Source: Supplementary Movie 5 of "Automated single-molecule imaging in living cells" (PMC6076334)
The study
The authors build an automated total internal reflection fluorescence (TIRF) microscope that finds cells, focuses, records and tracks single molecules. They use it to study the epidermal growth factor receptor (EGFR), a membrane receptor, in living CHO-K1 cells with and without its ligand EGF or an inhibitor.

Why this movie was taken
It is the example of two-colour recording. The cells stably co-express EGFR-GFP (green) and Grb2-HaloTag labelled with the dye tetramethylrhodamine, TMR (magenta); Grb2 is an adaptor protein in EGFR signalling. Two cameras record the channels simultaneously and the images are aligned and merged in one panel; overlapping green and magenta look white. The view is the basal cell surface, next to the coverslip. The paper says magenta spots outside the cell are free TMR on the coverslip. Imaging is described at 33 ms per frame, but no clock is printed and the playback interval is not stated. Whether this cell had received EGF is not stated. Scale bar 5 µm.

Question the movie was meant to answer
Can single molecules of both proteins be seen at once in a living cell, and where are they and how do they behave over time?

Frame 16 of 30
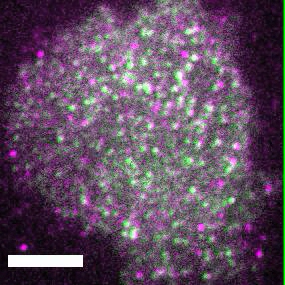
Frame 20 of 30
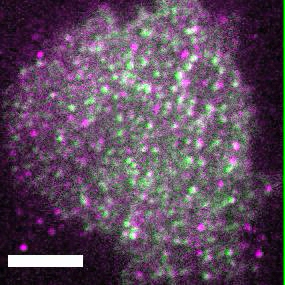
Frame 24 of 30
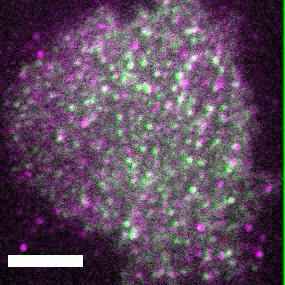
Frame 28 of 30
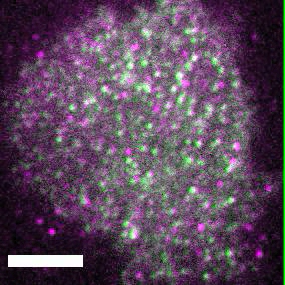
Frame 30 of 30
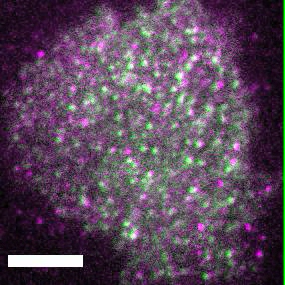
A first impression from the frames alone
One steady receptor spot seems to receive Grb2 signal more than once. Seen: the EGFR spot stays in place. Grb2-channel signal over it looks raised around frame 19, clearly raised at 23-26, lower at 27, and partly raised again around 28-29. The notes describe only the 23-26 visit as clear. Constant GFP leak cannot produce steps while EGFR is steady. Inference: this could be repeated capture at one multi-receptor site, or one TMR-Grb2 blinking while bound. Established: SH2 rebinding at clustered EGFR is reported in A431 cells (PMC4841779, cited in the notes). The first and last rises are weak, so recurrence is tentative.

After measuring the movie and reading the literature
Grb2 signal rises once; repeat not shown
At one steady receptor spot the adaptor-channel signal rises once near the end of the clip; the apparent return visits are no larger than fluctuations at other places in the same cell, although a repeat this faint would usually be missed.

Grb2 is a cytosolic adaptor that docks on phosphorylated EGFR. The first reader thought one steady EGFR spot received Grb2 signal around frame 19, at 23-26 and again at 28-29. This is one site in one cell, and the main limit comes first: at this faint level my two-period fit finds an injected second visit only 16-20% of the time. It cannot rule a repeat out.

The spot lies at pixel (104,88), above and right of the short EGFR row. Of 251 EGFR spots its Grb2 trace best matches the description, so it is a selected case. Grb2 was read two pixels to the right, the measured channel offset.

The receptor signal is steady. The Grb2 channel rises from about 102 in frames 1-18 to 124-152 in frames 22-29 and is 95 at frame 30. One elevated period is supported (p at most 0.002) and GFP shows no step, so varying GFP leak does not explain it. The average over all spots does not rise.

Recurrence is not shown. A second period does not improve the fit (p 0.54-0.85), here or at the three other sites tested. The dip at frame 27 is matched somewhere in frames 23-28 in 26.5% of background traces and 38% of EGFR spots, and it is smaller than 98% of injected full one-frame gaps. The frame 19 bump is matched at some early frame in 51.5% and 63%. Speaking the other way, at those exact frames both are in the top 4-6%, a real one-frame visit would often look like frame 19, and simulated noise alone gives such a bump in only 3.5%. The fit does find a real dip at the bright spot (201,227), whose step is over twice as large.

The single rise is modest: 6% of EGFR spots and 3.2% of random positions have one as strong. Whether it is Grb2 binding, a passing molecule or crowding is untested. EGF status is not stated, and the colour data look compressed.

The two other movies opened showed no two-colour recording. The paper plots average Grb2 residence and MSD after EGF and links residence to EGFR clusters; I found no single-site trace. Rebinding at clusters is already proposed in PMC4841779, and TMR photoswitching is documented in PMC11301680.

Conclusion: one weak rise; the repeats match ordinary fluctuation, and these data are too noisy to decide between rebinding and blinking.

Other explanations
1. Repeated capture of Grb2 at a multi-receptor site (about 12%). For: frame 19 fits a brief visit; SH2 rebinding at clusters is proposed in PMC4841779. Against: no second period detected (p=0.54-0.85), but that fit is weak at this height; the dip at 27 is smaller than 98% of injected full gaps. Partial or sub-frame gaps are not testable.
2. One TMR-Grb2 blinking while bound (about 8%). For: TMR photoswitches (PMC11301680), and the spot at (201,227) dips and returns within two frames. Against: as for rival 1. The movie cannot tell 1 from 2.
3. Varying GFP leak. Against: GFP is steady through the rise and the magenta-minus-green trace also rises (LR 30.2). Leak may explain the baseline (across spots slope 0.66, r=0.83), which the data do not separate from true co-residence.
4. Global focus or brightness change. Against: mean Grb2 signal over 251 spots stays at 45-51.
5. Chance passage of an unrelated Grb2 spot: open for the single rise; 3.2% of random positions show one as strong, and this site was picked from 251.

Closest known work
Nearest opened: PMC4841779 (passages): live-cell single-molecule SH2 recruitment in EGF-treated A431 cells; proposes that clustering promotes SH2 rebinding, citing Oh et al. 2012. Same: the idea of repeat capture. Differs: a kinetic inference, not a two-colour trace at one spot; different cell line. Left as new here: nothing shown.
PMC6076334 (opened): same movie; Grb2 residence lengthens as EGFR clusters, population averages only.
PMC11301680 (opened in passages): HaloTag-TMR repeatedly switches bright and dark in live E. coli; supports the blinking rival.
PMC13102277 (search result only): DNA-PAINT mapping of EGFR-Grb2 assemblies.
PMC2877007 (search result only): simulation of Grb2 recruitment to clustered EGFR.

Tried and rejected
Withdrawn: my earlier statement that a full one-frame gap would be detected in over 99% of cases. That figure was for a preset frame in simulated noise; the searching fit has 17% power on real traces.
Other sites: (59,138) one rise at 23-26 (p=0.002), second period p=0.42; (71,107) no significant rise (p=0.45); (87,103) one rise at 24-30 (p=0.008), second p=0.13. The first is also a fair match to the description.
Population: two-period scores at EGFR spots match background (95th percentiles 12.5 and 12.4), so no excess is seen, with the same low power for faint events.
Global brightness shift: rejected.

